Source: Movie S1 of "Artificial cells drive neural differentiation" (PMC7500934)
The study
The authors build artificial cells, lipid vesicles containing an E. coli S12 cell-free extract and DNA, designed to make and release brain-derived neurotrophic factor (BDNF). They test these, and BDNF made by the extract alone, on cultured mammalian cells and frog axons.

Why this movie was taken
It belongs to the tests of whether BDNF made in the cell-free reaction is biologically active. Whole eyes from Xenopus laevis embryos (stage 24 in the caption) were cultured on polylysine- and laminin-coated glass at 20 °C, and single retinal ganglion cell axons were filmed; the leading tip of an axon is the growth cone. Here the medium received the BDNF-expressing reaction (1:200); no artificial cells were used. A companion movie shows the reaction without DNA template. Single panel, brightfield, no fluorescent marker. Stacks were taken every 5 min for 35 min (8 time points), and the best-focused plane was chosen at each. No clock or scale bar is visible in the frames seen. Identified from the file name and caption; no label in those frames confirms the treatment.

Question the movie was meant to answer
How do the position and shape of the axon tip behave over the filmed period in this treatment?

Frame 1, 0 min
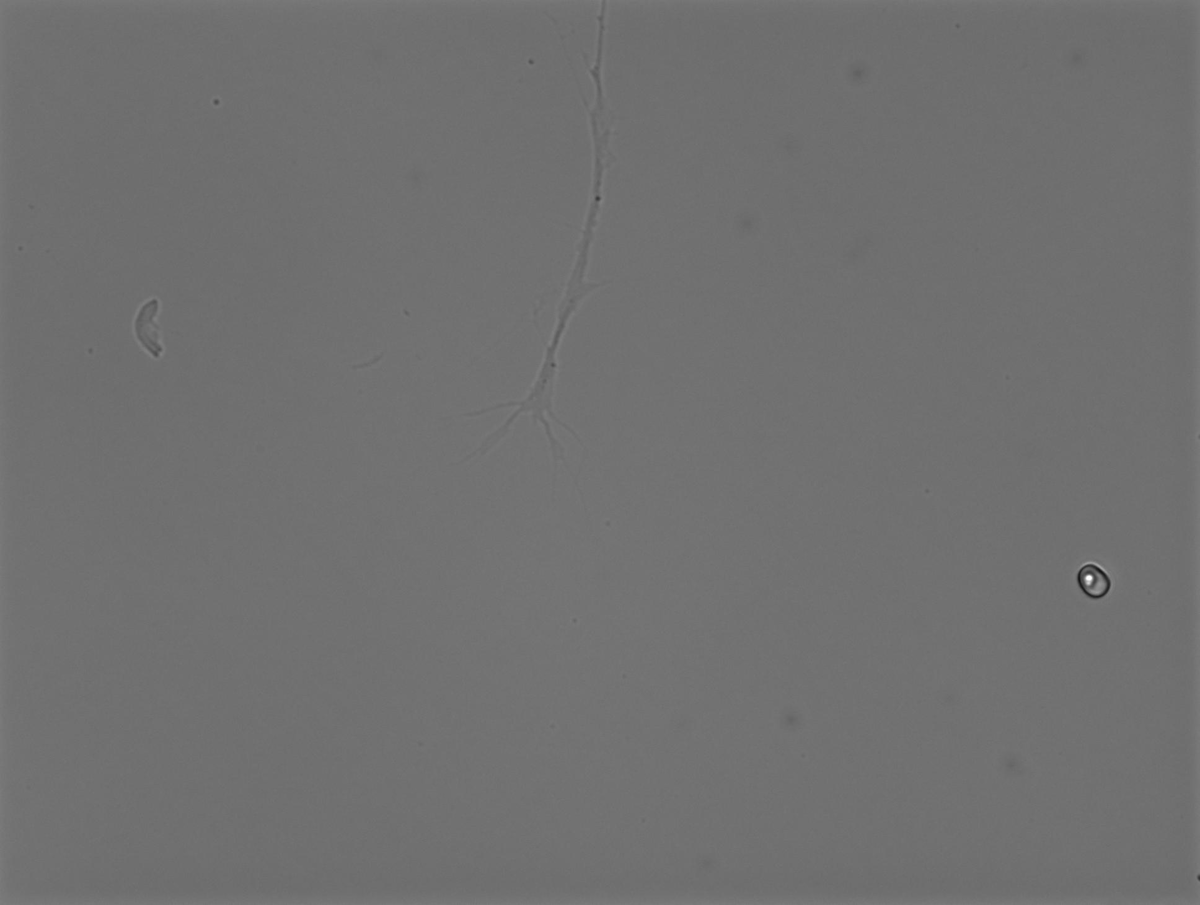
This is a single retinal ganglion cell axon in the act of exploring. Its cell body lies in the cultured eye, outside the field, and its growth cone has spread on the laminin-coated glass. A growth cone normally advances when actin polymerises at the tips of filopodia and lamellipodia, integrins grip the laminin, and microtubules follow from the shaft to consolidate new axon. In other work, BDNF acts on Xenopus retinal axons through the TrkB receptor, whose signalling changes actin turnover, adhesion and local protein synthesis. The experiment asks whether BDNF made by a bacterial extract can engage this machinery, read out as extension and reshaping of the tip.

At this point the growth cone looks intact and motile in form: a slim central region, with little broad lamella, gives off several long filopodia fanned forward and sideways. The shaft is continuous, with short side protrusions, including one just behind the tip, and shows no gross beading or fragmentation. Open substrate lies ahead. The refractile oval body far from the axon is probably a yolk platelet or debris shed from the embryo, not part of the neuron. One frame cannot show whether the tip is advancing, pausing or already responding to BDNF.

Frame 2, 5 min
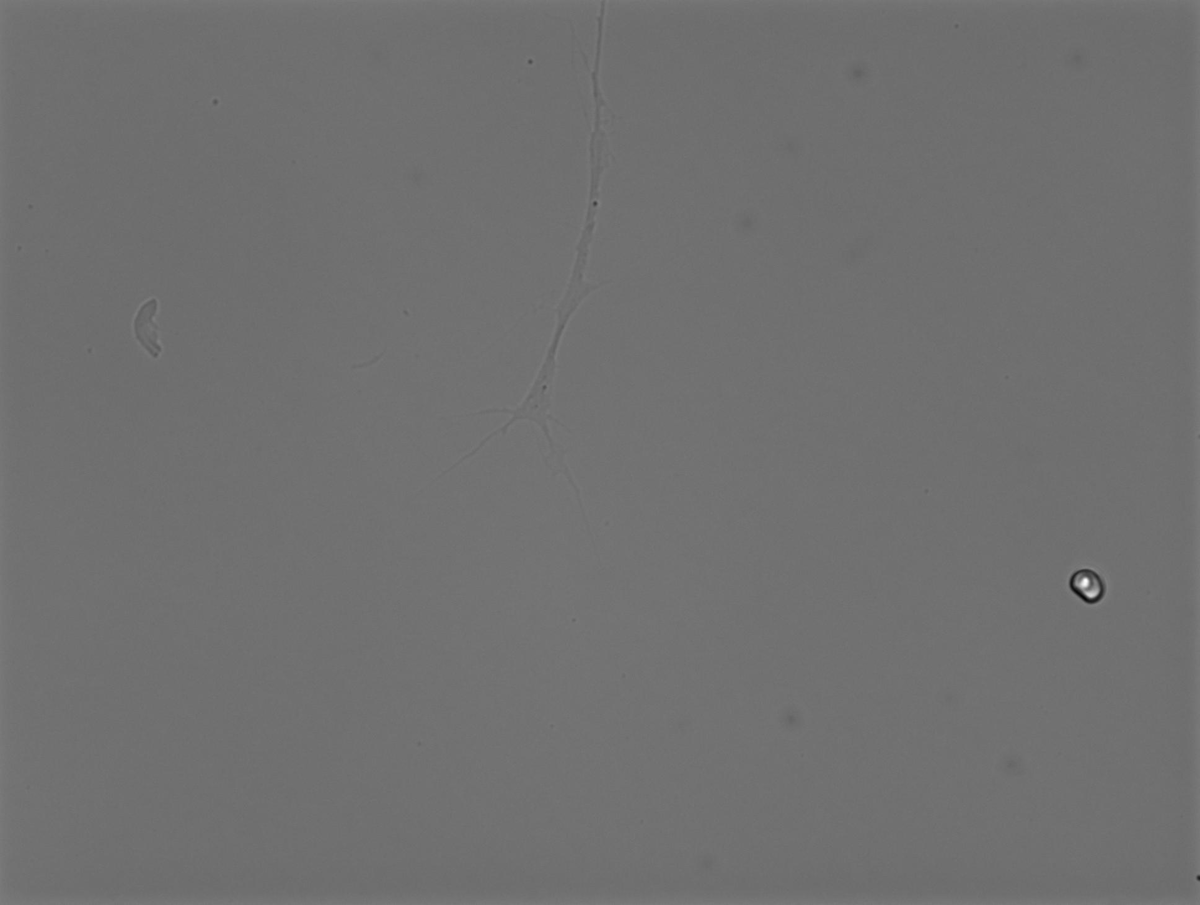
The growth cone is reorganising its filopodia more than it is advancing. Two of the fan's protrusions now dominate and diverge ahead of the tip, both reaching farther than before, one of them by about half its former length. The filopodium pointing straight left keeps its reach but has thinned, and one on the opposite flank has shortened. This fits actin assembly outpacing retrograde flow in some filopodia and losing to it in others, so the tip samples new laminin in two directions. The central region has shifted only slightly forward, so the axon has gained little consolidated length, probably because microtubules have not yet followed either branch.

Behind the tip, the shaft stays continuous and keeps its side protrusion. A dark granule in the distal shaft now lies closer to the growth cone, while another farther back has hardly moved. The distal one is perhaps an organelle carried forward, though two time points cannot establish directed transport. This much filopodial turnover is ordinary for a growth cone, so it cannot yet be credited to BDNF. The distant refractile body merely shifts and turns, as loosely attached material would.

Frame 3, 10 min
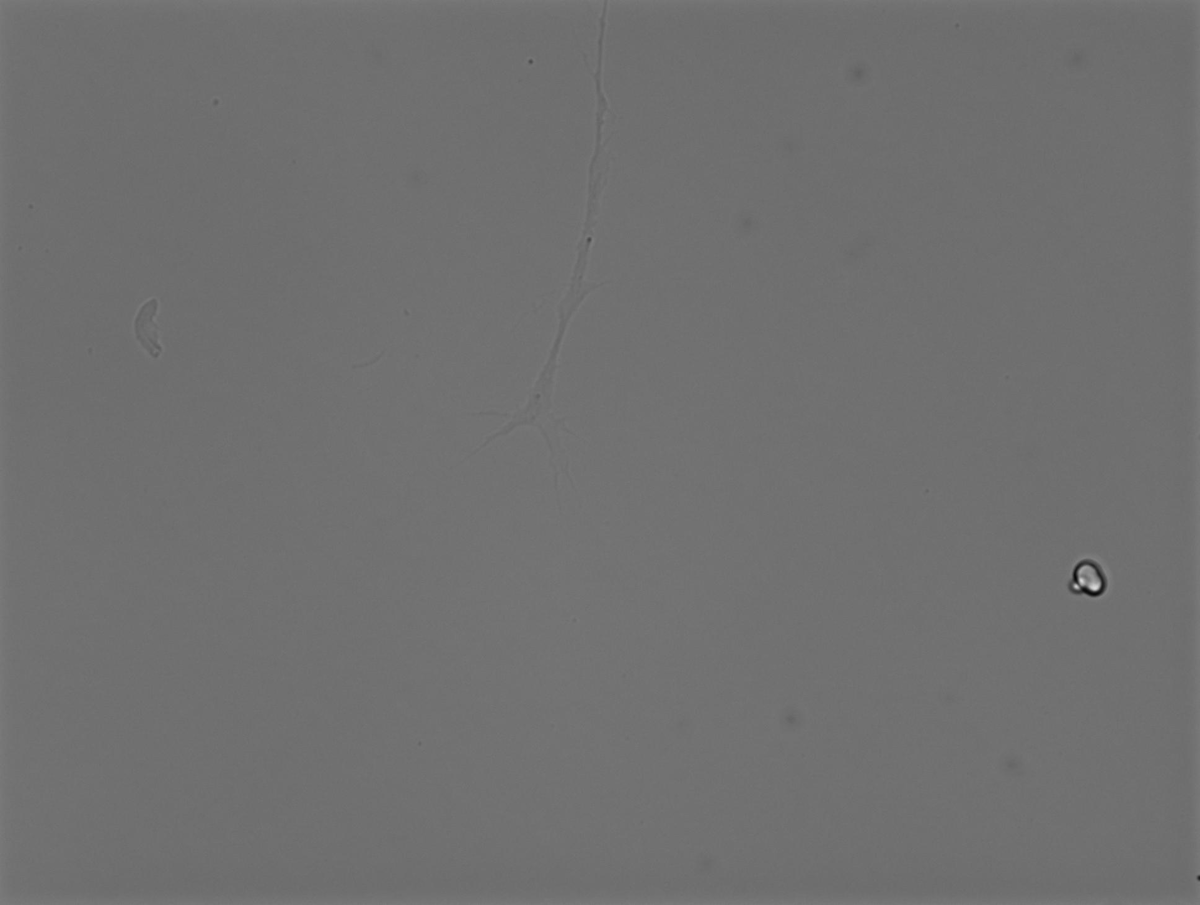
The growth cone is still sampling the substrate without committing to a direction. Both long leading filopodia that dominated at 5 min have shortened, the forward arm now ends in a short fork, and fine filopodia spread on the side away from the left arm. The straight-left filopodium has shortened too. Neither branch has become new axon, and the central region has barely moved. Retrograde actin flow has probably outpaced assembly in the long filopodia, perhaps because their laminin grip was too weak to bring microtubules forward. The shaft and its side protrusion persist, so this is local turnover, not collapse.

The granule farther back in the shaft has now taken a large step toward the tip, about a quarter of the growth cone's original fan width, while the distal granule crept. In the previous interval the distal one moved and the other stayed. The shaft's side protrusions did not move with them, so each granule probably travels along the axon in its own bouts, as stop-and-go organelles do, rather than being carried by a uniformly stretching shaft. The distant refractile body now shows a small side lobe, from either rotation or blebbing. A specific BDNF response is still not evident.

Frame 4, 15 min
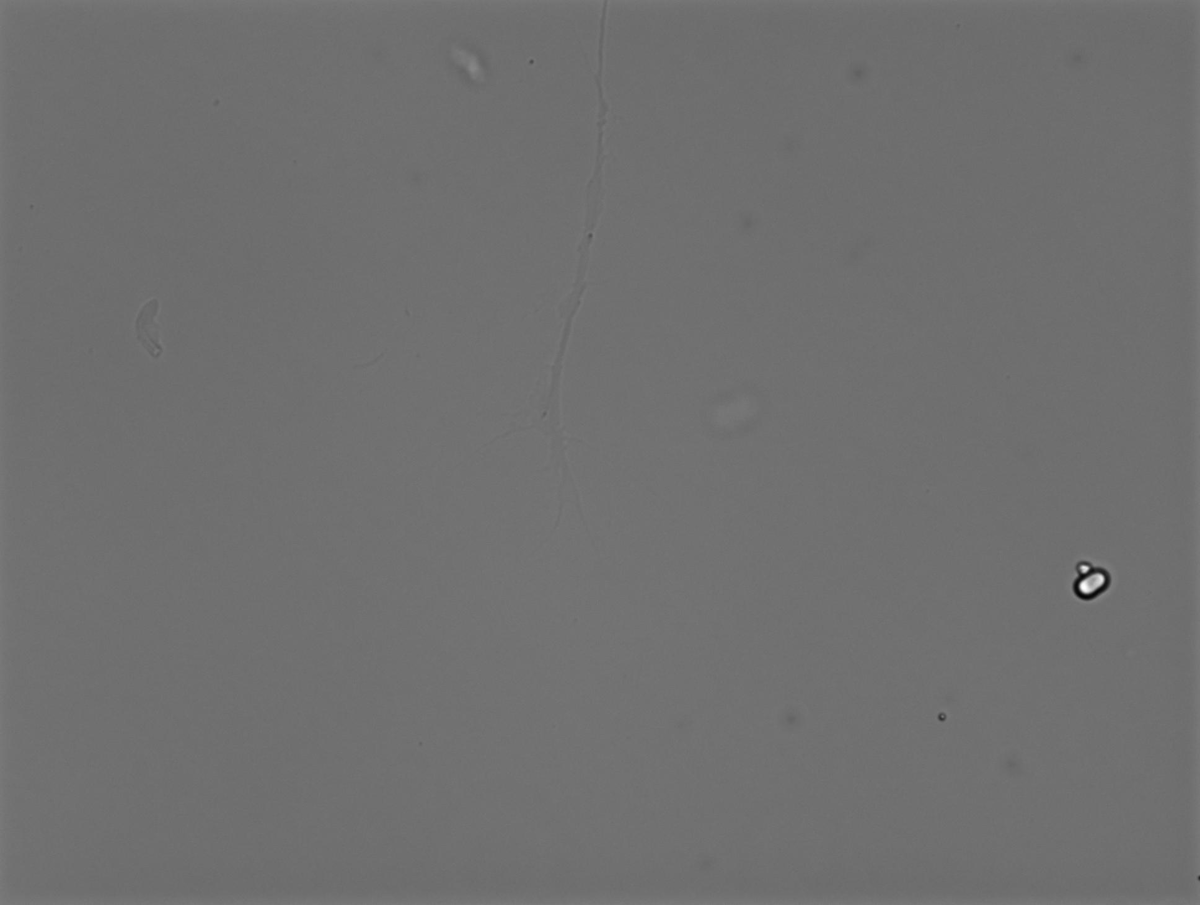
The growth cone now appears to be committing forward, its first likely advance rather than turnover in place. The lower left arm that helped form the fork at 10 min has thinned to a fine strand, and the straight-left filopodium has almost gone. The distal axon instead broadens past the old branch point along the forward arm, which splits into two fine filopodia reaching well beyond their extent at 10 min. One forward route probably gained enough laminin grip to resist retrograde flow, letting central cytoplasm and perhaps microtubules enter as the competing side lost support. Contrast is weaker across the whole plane of focus, so some of the left arm's thinning may be optical, and the forward process could still be exploratory.

The side protrusion behind the tip has largely withdrawn, while the shaft remains continuous and has swung slightly toward the forward route. A flat swelling about twice the local shaft width, first faintly visible at 10 min, has moved along the shaft toward the tip. It resembles the actin-rich waves that widen neurites in cultured rat neurons (PMC4805541), though nothing here labels actin. The distal granule has again moved forward; the other has paused just ahead of the swelling. The refractile body's lobe has turned with it, favouring rotation over fresh blebbing. The timing is compatible with a BDNF effect, but spontaneous advance would look the same.

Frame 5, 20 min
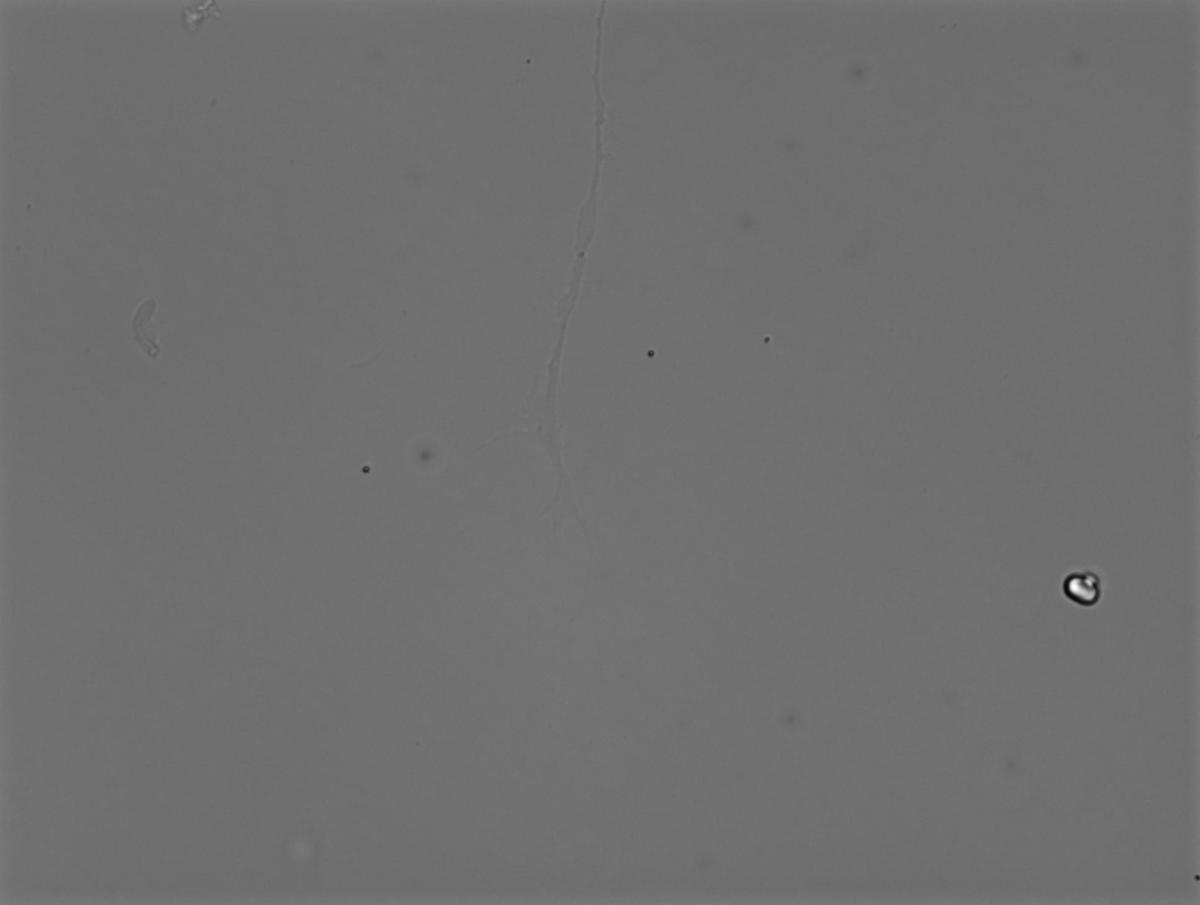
The axon is extending the forward route it took at 15 min while still holding its rejected one. Past the old branch point the process is thicker, curves slightly to one side, and then forks into several fine filopodia, the longest reaching farther than at 15 min. The lower left arm has not withdrawn: it persists as a thin filopodium about as long as at 10 min. Cytoplasm and perhaps microtubules have probably entered the favoured route, whereas the left arm is thin and probably supported mainly by actin. The growth cone is therefore favouring one side without having fully eliminated the other. Contrast is low, so the exact boundary between new shaft and growth cone is uncertain.

The swelling behind the tip has moved farther toward it. The granule at its front has also stepped forward, so its standstill at 15 min looks like a pause, and the distal granule continues at its slower pace. These movements fit stop-and-go transport, with the swelling as a possible second carrier of material toward the growth cone. The shaft remains continuous, without collapse or beading. One axon extending this way is compatible with active BDNF, but does not separate it from spontaneous growth on laminin.

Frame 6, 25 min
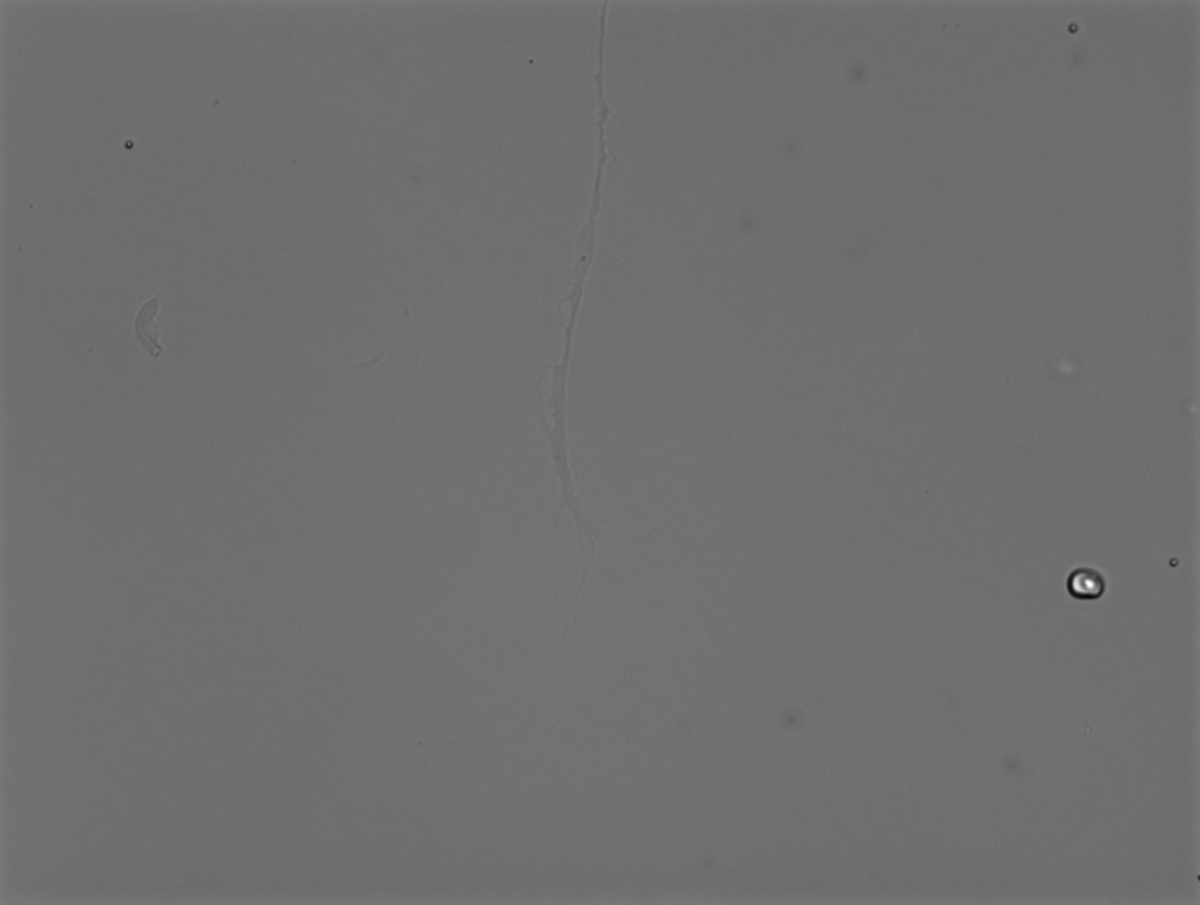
The axon is consolidating its forward route and giving up the rejected one. The lower left arm has faded to a faint trace on the glass, while the forward process has become distinct shaft past the old branch point. It ends in a small, slender growth cone that splits into several fine filopodia, one reaching well ahead of anything at 20 min. Microtubules and cytoplasm have probably filled the process while actin-driven sampling resumes at its tip. Slightly clearer focus may account for part of the apparent gain, but not for the left arm's fading.

The distal shaft has shifted sideways, straightening its curve, and faint membrane traces remain where its edge and the old growth cone lay. Traction from the growth cone could be pulling the shaft taut and peeling it from older adhesions, leaving bits of adherent membrane behind.

The distal granule has taken its largest step and now lies in newly consolidated shaft beyond the old branch point. The other granule has scarcely moved, while the swelling has moved on and now begins to enclose it. A swelling that overtakes a granule cannot simply be riding with it in a uniform forward flow. The extension strengthens the case for advance, but still not for BDNF as its cause.

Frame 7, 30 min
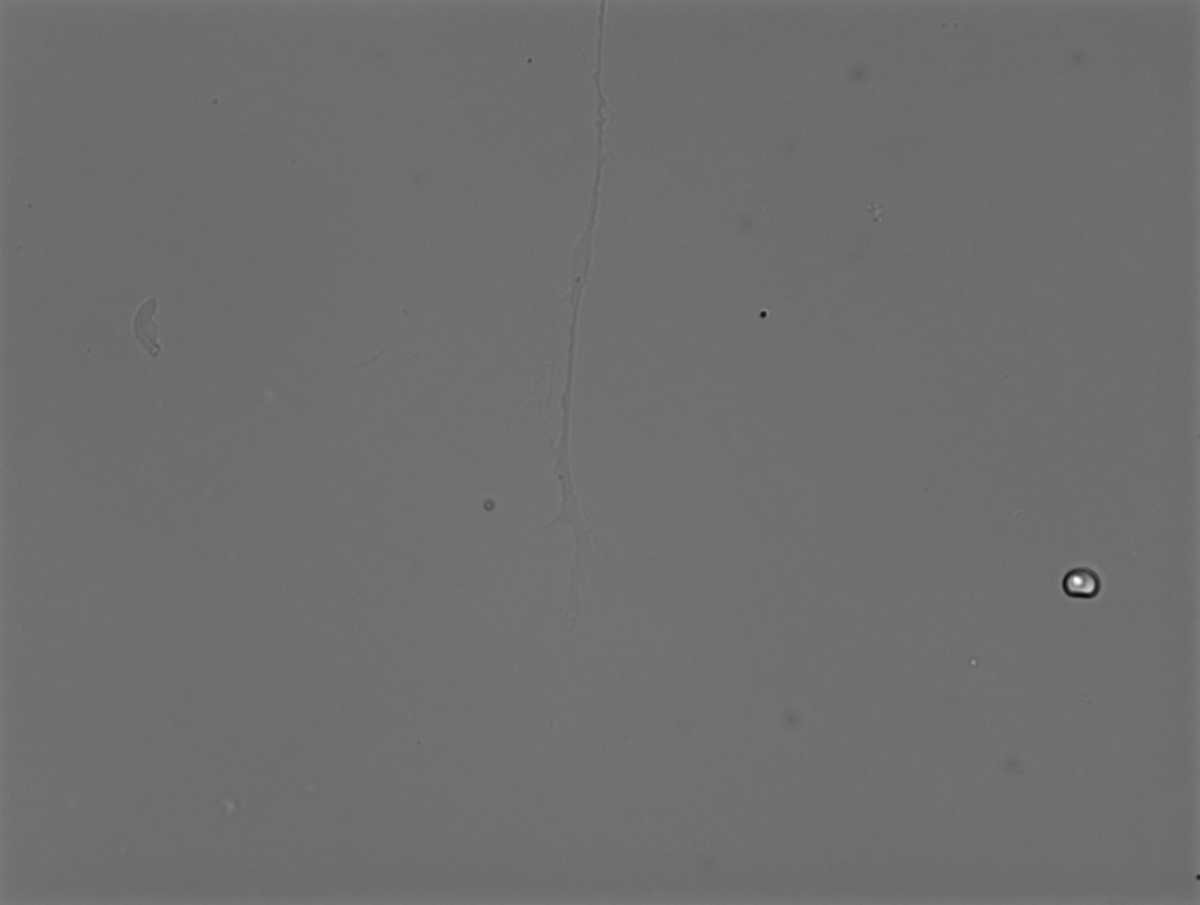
The growth cone has gone back to sampling, with little clear forward gain, while the axon behind it straightens. The point where its filopodia diverge lies only slightly ahead of its place at 25 min, and the farthest filopodium reaches no farther. Within that limit the cone has reshaped: one long filopodium now points back toward the lost left side, and the forward lead has thickened into a narrow process with fine tips. Cytoplasm is probably entering the lead before the cone as a whole moves on.

The distal shaft has lost more of its bow and looks thinner. This fits the growth cone pulling against its laminin grip and drawing the shaft taut, though the shaft's own contraction or loosened adhesion would also straighten it. Faint traces persist along its former path, now clearly separated from the shaft, probably as still-adherent membrane.

Both granules have moved clearly toward the tip again. The distal one, followed since the start, now lies just behind the growth cone, and the other travels inside the swelling, which is also closer to the tip. Supply from behind thus seems to continue while the tip pauses. Advance appears intermittent, without collapse, so no BDNF-specific effect can be read from this interval.

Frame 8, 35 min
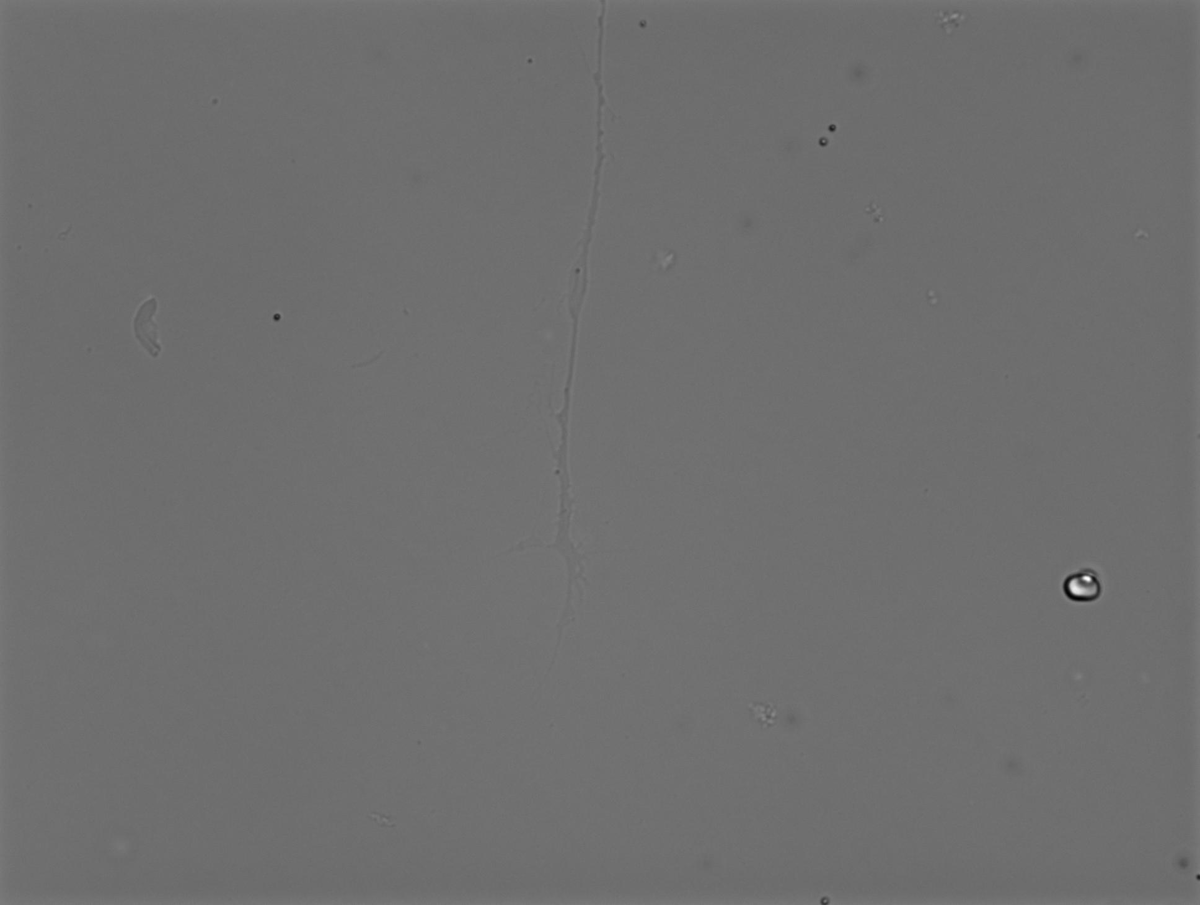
The growth cone makes a clearer forward step in this last interval, turning some of the exploratory zone seen at 30 min into axon. The shaft now continues distinctly past the old tip centre. It ends in a broader growth cone with a sturdy arm to the left, short filopodia on the opposite side and a forward process whose filopodium reaches well beyond any earlier one. Adhesion probably held the leading filopodia long enough for microtubules and cytoplasm to enter, while actin assembly rebuilt the sampling front. Sharper focus may exaggerate the gain in thickness, but not the change in position.

The faint traces beside the distal shaft have stayed where they were as the shaft moved away, which supports adherent membrane left behind. A short bump and a fine strand still join the shaft to that side. The swelling has moved farther toward the tip and passed most of the way over the shaft granule. Both granules have slipped back slightly while the growth cone advanced, so their transport is not tied step by step to growth.

Over 35 min, the axon chose one route and advanced intermittently without collapse. That fits active BDNF, but the axon in the companion no-template movie also extends and remodels its filopodia, so attributing this advance to BDNF needs more axons in both conditions.

